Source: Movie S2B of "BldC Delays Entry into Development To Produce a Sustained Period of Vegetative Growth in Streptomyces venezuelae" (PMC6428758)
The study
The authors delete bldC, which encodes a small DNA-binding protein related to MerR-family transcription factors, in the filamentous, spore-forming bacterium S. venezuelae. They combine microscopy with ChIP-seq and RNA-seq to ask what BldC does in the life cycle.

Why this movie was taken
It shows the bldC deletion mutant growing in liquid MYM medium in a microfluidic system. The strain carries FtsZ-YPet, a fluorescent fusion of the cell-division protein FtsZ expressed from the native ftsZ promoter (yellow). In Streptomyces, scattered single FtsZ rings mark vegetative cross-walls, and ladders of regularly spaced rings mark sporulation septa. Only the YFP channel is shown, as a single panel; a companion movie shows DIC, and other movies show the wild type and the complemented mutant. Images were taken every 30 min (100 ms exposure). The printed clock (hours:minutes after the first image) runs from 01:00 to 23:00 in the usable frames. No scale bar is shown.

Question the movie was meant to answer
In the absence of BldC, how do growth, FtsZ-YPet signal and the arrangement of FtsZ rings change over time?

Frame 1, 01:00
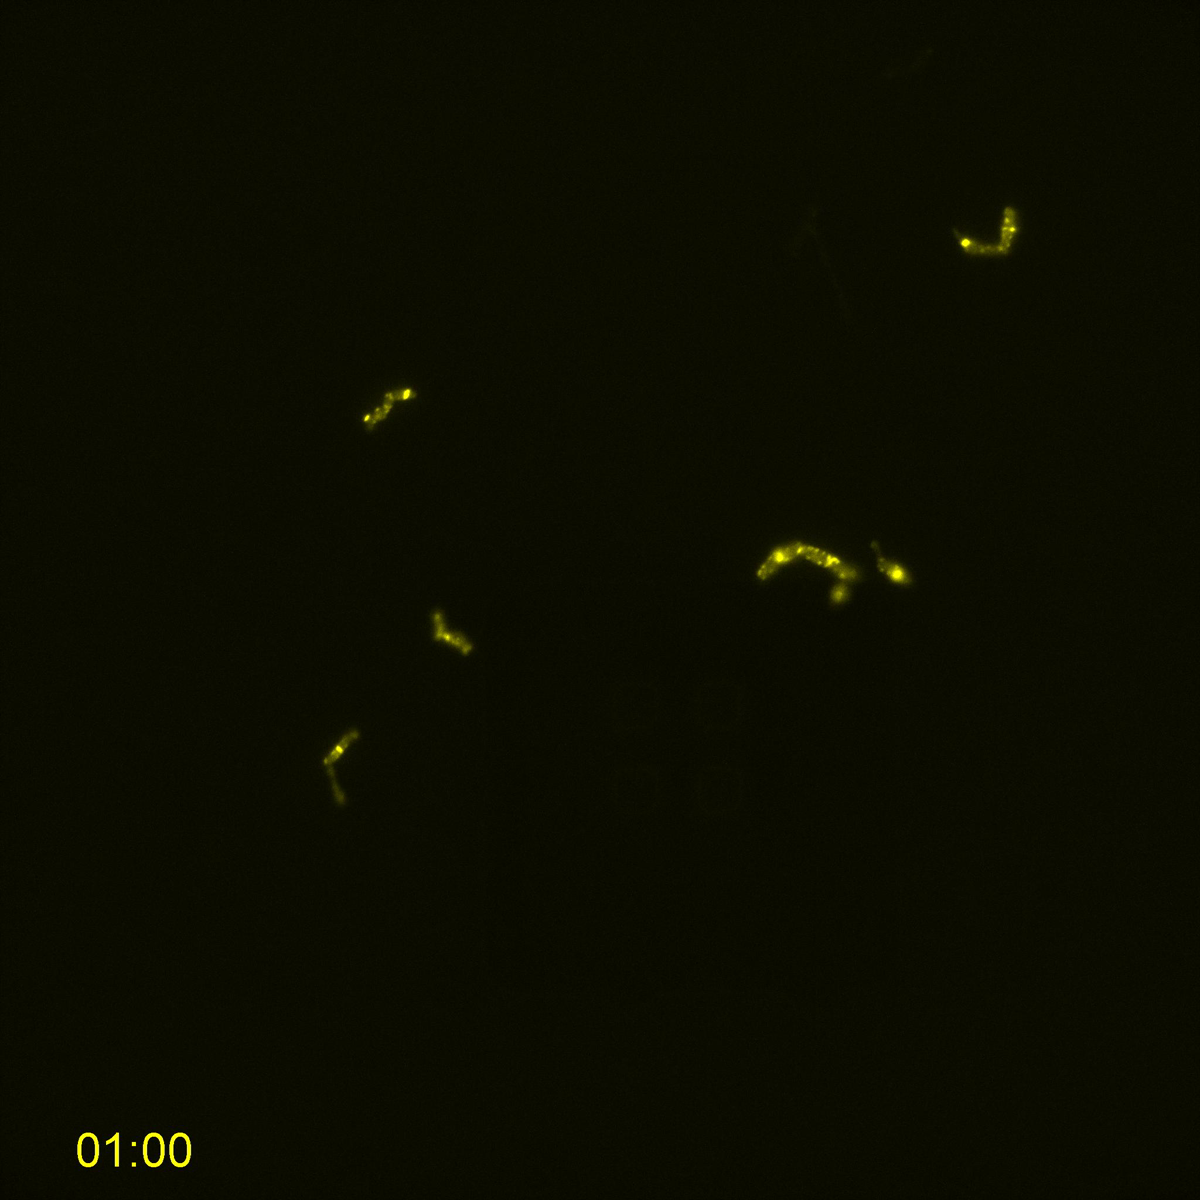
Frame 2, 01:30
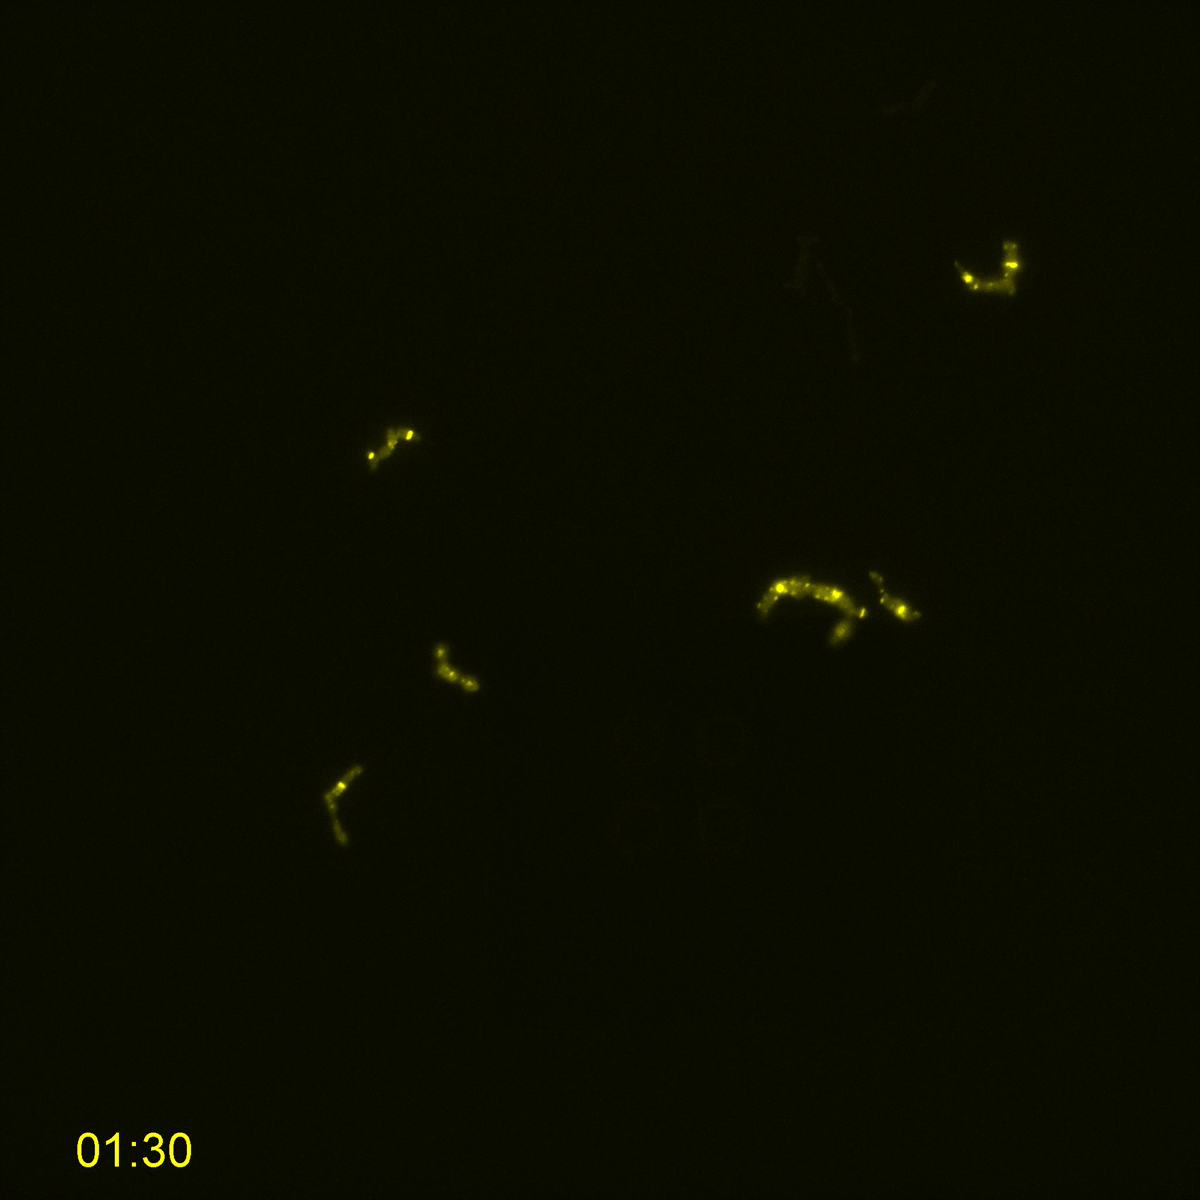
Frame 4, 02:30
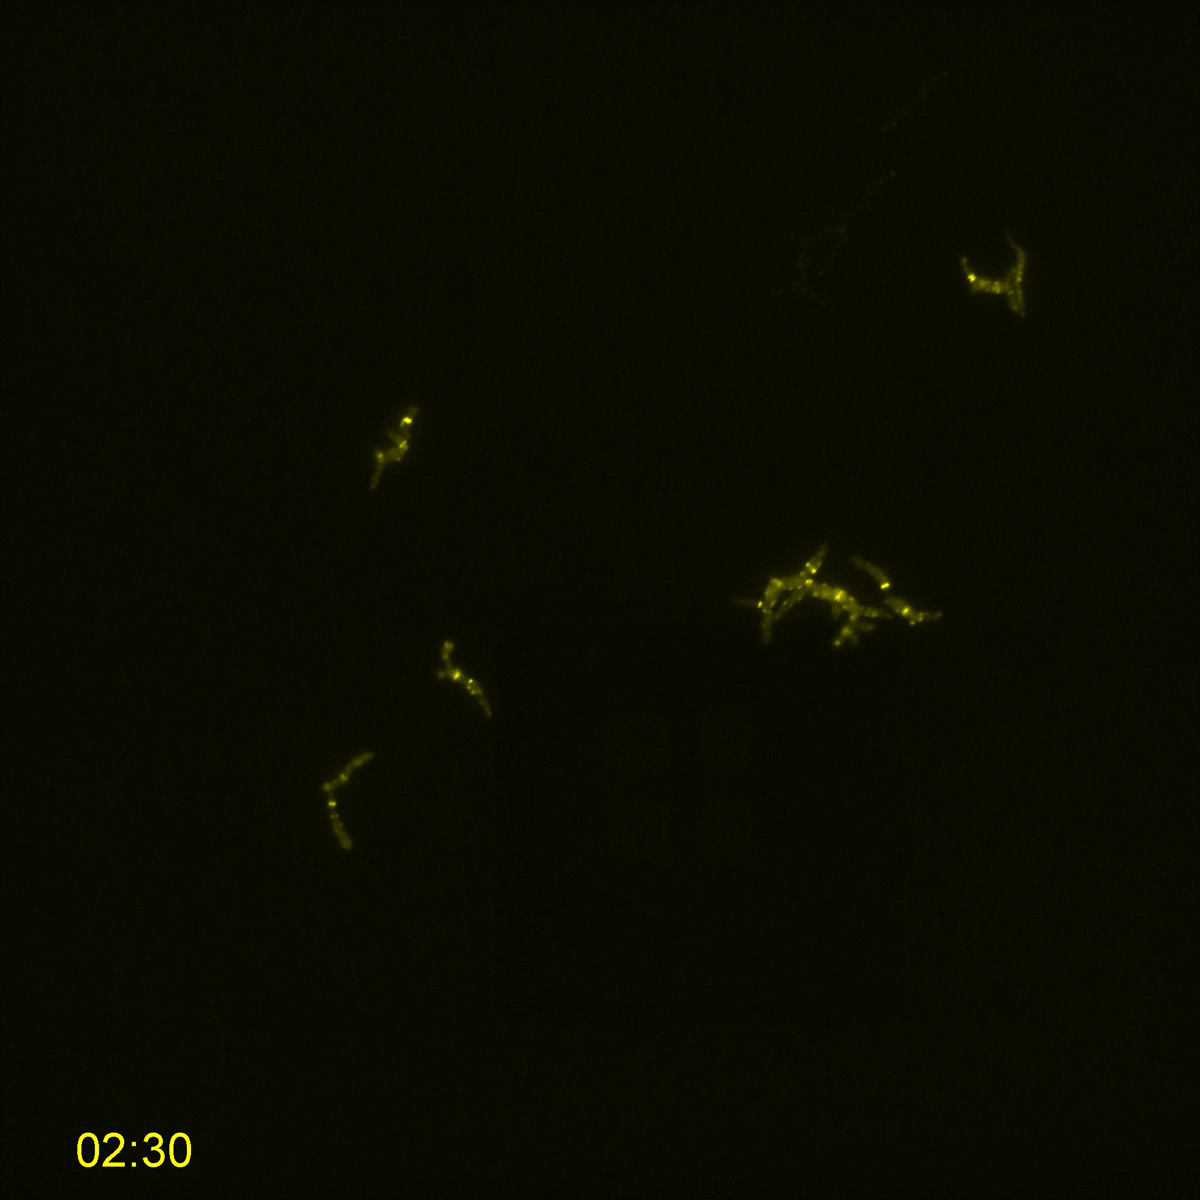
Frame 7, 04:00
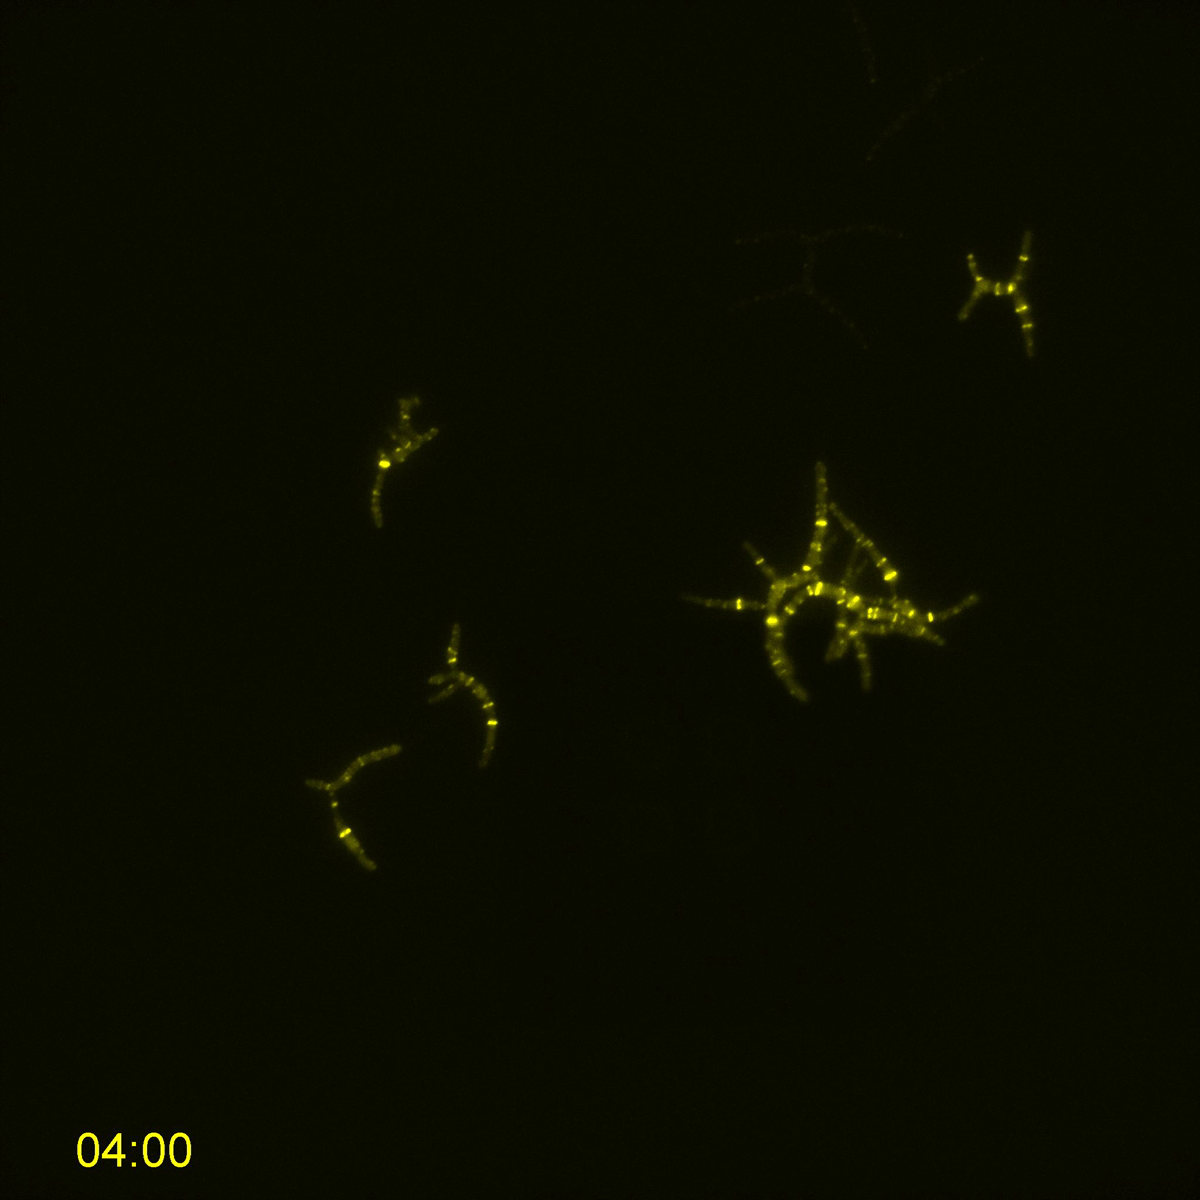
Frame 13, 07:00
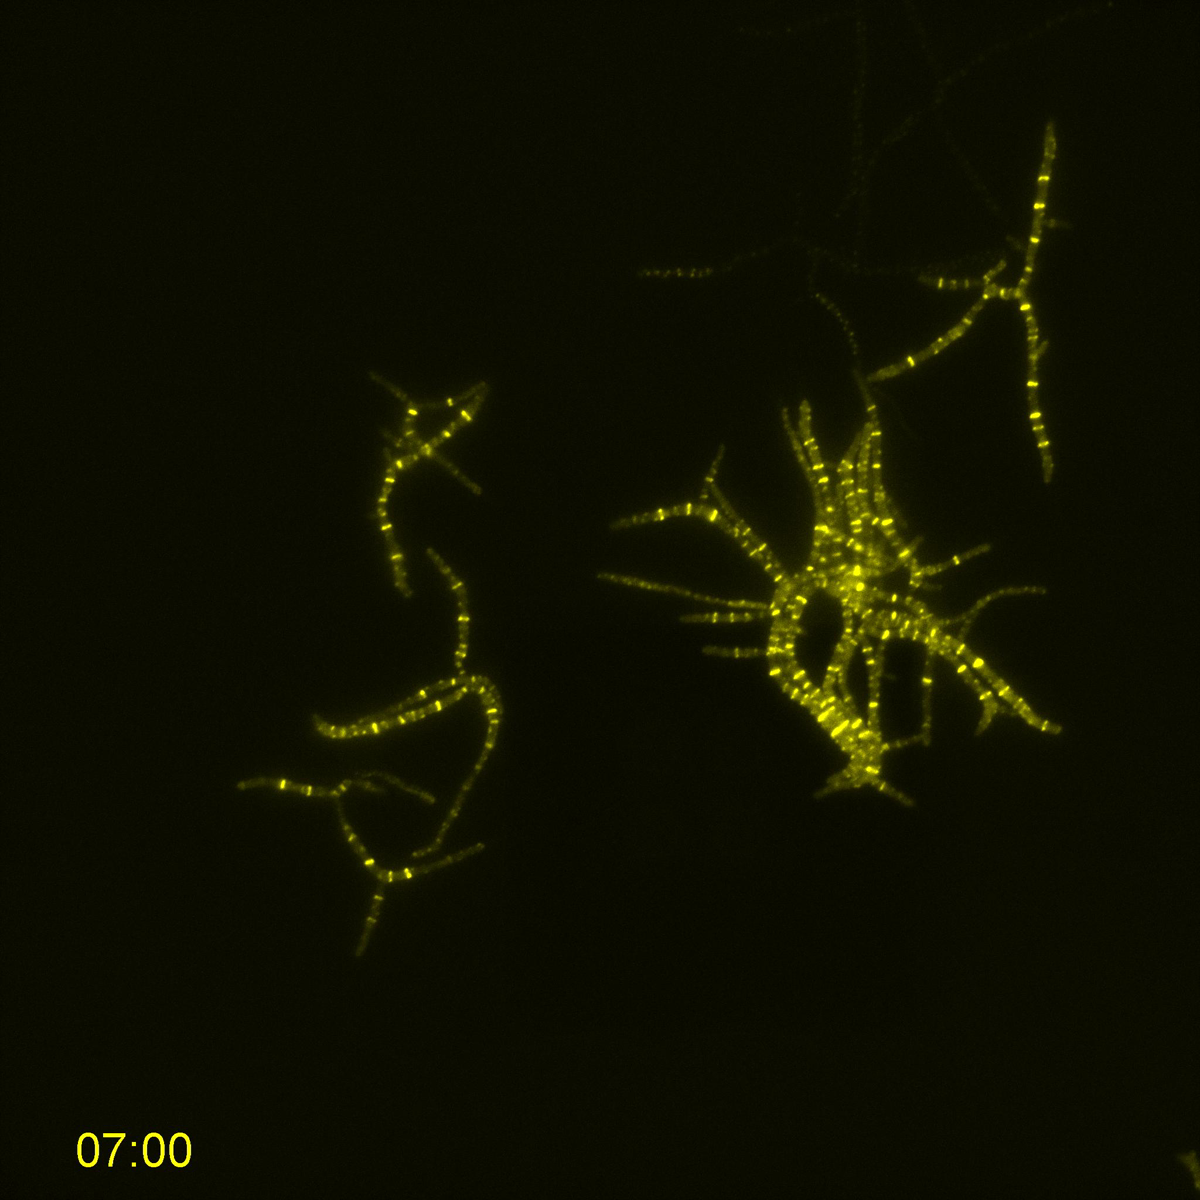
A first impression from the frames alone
The start and end states may match: the mutant may propagate by a rod-fragment cycle instead of by spores. Frames show that the movie opens with short, bent, FtsZ-rich fragments that put out branches within about 1.5 h. It ends with hyphae whose bars tilt at mixed angles. The companion DIC, as recorded in the notes, shows jointed rods at both ends of the movie and no round spores. Inference: early septation followed by breakage at septa could make regrowth-competent fragments, closing a life cycle without true sporulation. The inoculum fragments were clearly viable, but whether the final rods are equivalent to them is untested. Mechanical shearing of ordinary hyphae during inoculum preparation is an alternative source of the starting fragments.

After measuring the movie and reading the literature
Mutant starts and ends as similar jointed rods
In the one field filmed, a Streptomyces mutant lacking BldC starts as short jointed rods and ends by splitting into rods of roughly similar length, but whether the late rods regrow, and whether they are spores or plain fragments, was not tested.

What is missing comes first. No late rod was followed through regrowth, and no resistance, wall or DNA test of these rods was found. The proposed fragment cycle is therefore untested, and everything measured on the mutant comes from one field.

The observation itself holds. In DIC the bldC mutant starts as short rods, several in hinged chains, which grow out within about 1.5 h. By frame 45 many hyphae have split into similar hinged rods, though an unbroken hypha remains in the measured region. Start units average 30.0 px (n=15) and end units 32.1 px (n=18), p=0.73; complemented end units average 15.1 px (n=15), p=2e-6 against the mutant end. At least 20 px long are 18 of 18 mutant end units, 12 of 15 start units and 1 of 15 complemented units. The units were hand-picked; only 6 of 15 start units were checked by overlay, about two complemented lines sit off their cells, and the longest end unit is probably several cells.

Some results go against a close match. Three start units are of complemented-spore length. All starting cells had spent about an hour in fresh medium, and control starting cells are rod-like as well, 5 of 5 objects viewed, so rod shape at the start does not mark a fragment. Splitting was still under way at the end: one stretch intact at frame 38 is three rods by frames 42-45.

I withdraw one argument. Interior FtsZ peaks occur in 15 of 18 mutant end rods and 1 of 15 complemented units, but the count excluded 5 px at each end, which leaves little of a short spore to examine. The only long complemented unit also has interior peaks. The difference may be geometry.

Methods answer the question of the inoculum: cultures were fully differentiated, mycelium was pelleted gently, and supernatant 'spores' were loaded. The starting rods are thus most simply the previous round's end products, and shearing is unlikely. The paper calls the 21 h cells mature spores, and its 3-day SEM shows rods, longer by eye than control spores, also called spores.

The best account, inferred, is elongated or incompletely separated spores, about 0.6. The nearest opened paper besides the source is the bldO study, with early whole-biomass sporulation in the same device and the same kind of inoculum. bldD spores are only mildly heat-sensitive, which shows that premature products can be real spores but does not test bldC. What is left as new is the length comparison in one field. Re-feeding late rods, with heat tests and wall and DNA stains, would decide.

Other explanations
1. Non-spore fragments able to regrow (first reader). For: smooth rods, quick outgrowth at the start. Against: 0 late rods followed through regrowth; source calls them spores. About 0.3.
2. Mechanically sheared inoculum. For: Methods allows a mycelial culture to seed the 30 ml preculture. Against: that culture was then grown to full differentiation, no shearing step is described, and chains are intact. About 0.07.
3. Length match is chance: start units had about 1 h in fresh medium and may have swollen. For: 5 of 5 control starting objects viewed are rod-like, though their end cells are about 15 px in the complemented strain; 3 of 15 mutant start units are only 14-17 px. Against: hinged chains resemble the late ones by eye. About 0.4 that swelling makes much of the match; not exclusive of the main reading.
4. Late rods are an unfinished stage. For: splitting still seen at frames 38-45; the 58 px unit is already constricted. Against: rods persist by eye in SEM at 3 days, on solid medium. About 0.35; not exclusive.

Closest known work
Nearest besides the source: PMC5485038 (opened, passages): bldO mutant and whiB overexpression; essentially the entire biomass sporulates early, same device, inoculum likewise the supernatant of fully differentiated cultures. Differs in gene; no start-end comparison in the passages read.
PMC6428758 (source, opened): same movie, calls the rods spores, does not compare start and end.
PMC4151990 (opened, passages): bldD spores mildly heat-sensitive, YhjH-induced spores as robust as wild type. Shows premature products can be real spores; does not test bldC.
PMC4282423 (abstract only): sspA mutant, altered spore shape.
Left as new: only the start-end length comparison and the roughly twofold length against the complemented strain, in one field.

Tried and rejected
Interior FtsZ bands per rod, as support for two-compartment rods: withdrawn, the counting window grows with length and the one long complemented unit also has bands. First crops of control starting cells missed them, redone. Wild-type end cells too crowded to measure. Shearing checked against Methods. No regrowth of late rods noticed in crops, but spent medium was flowing and there was no systematic search. A length-matched band count and a second blind measurement of rods were not run: the call budget is spent. Absolute sizes not given, as the movies carry no scale bar.

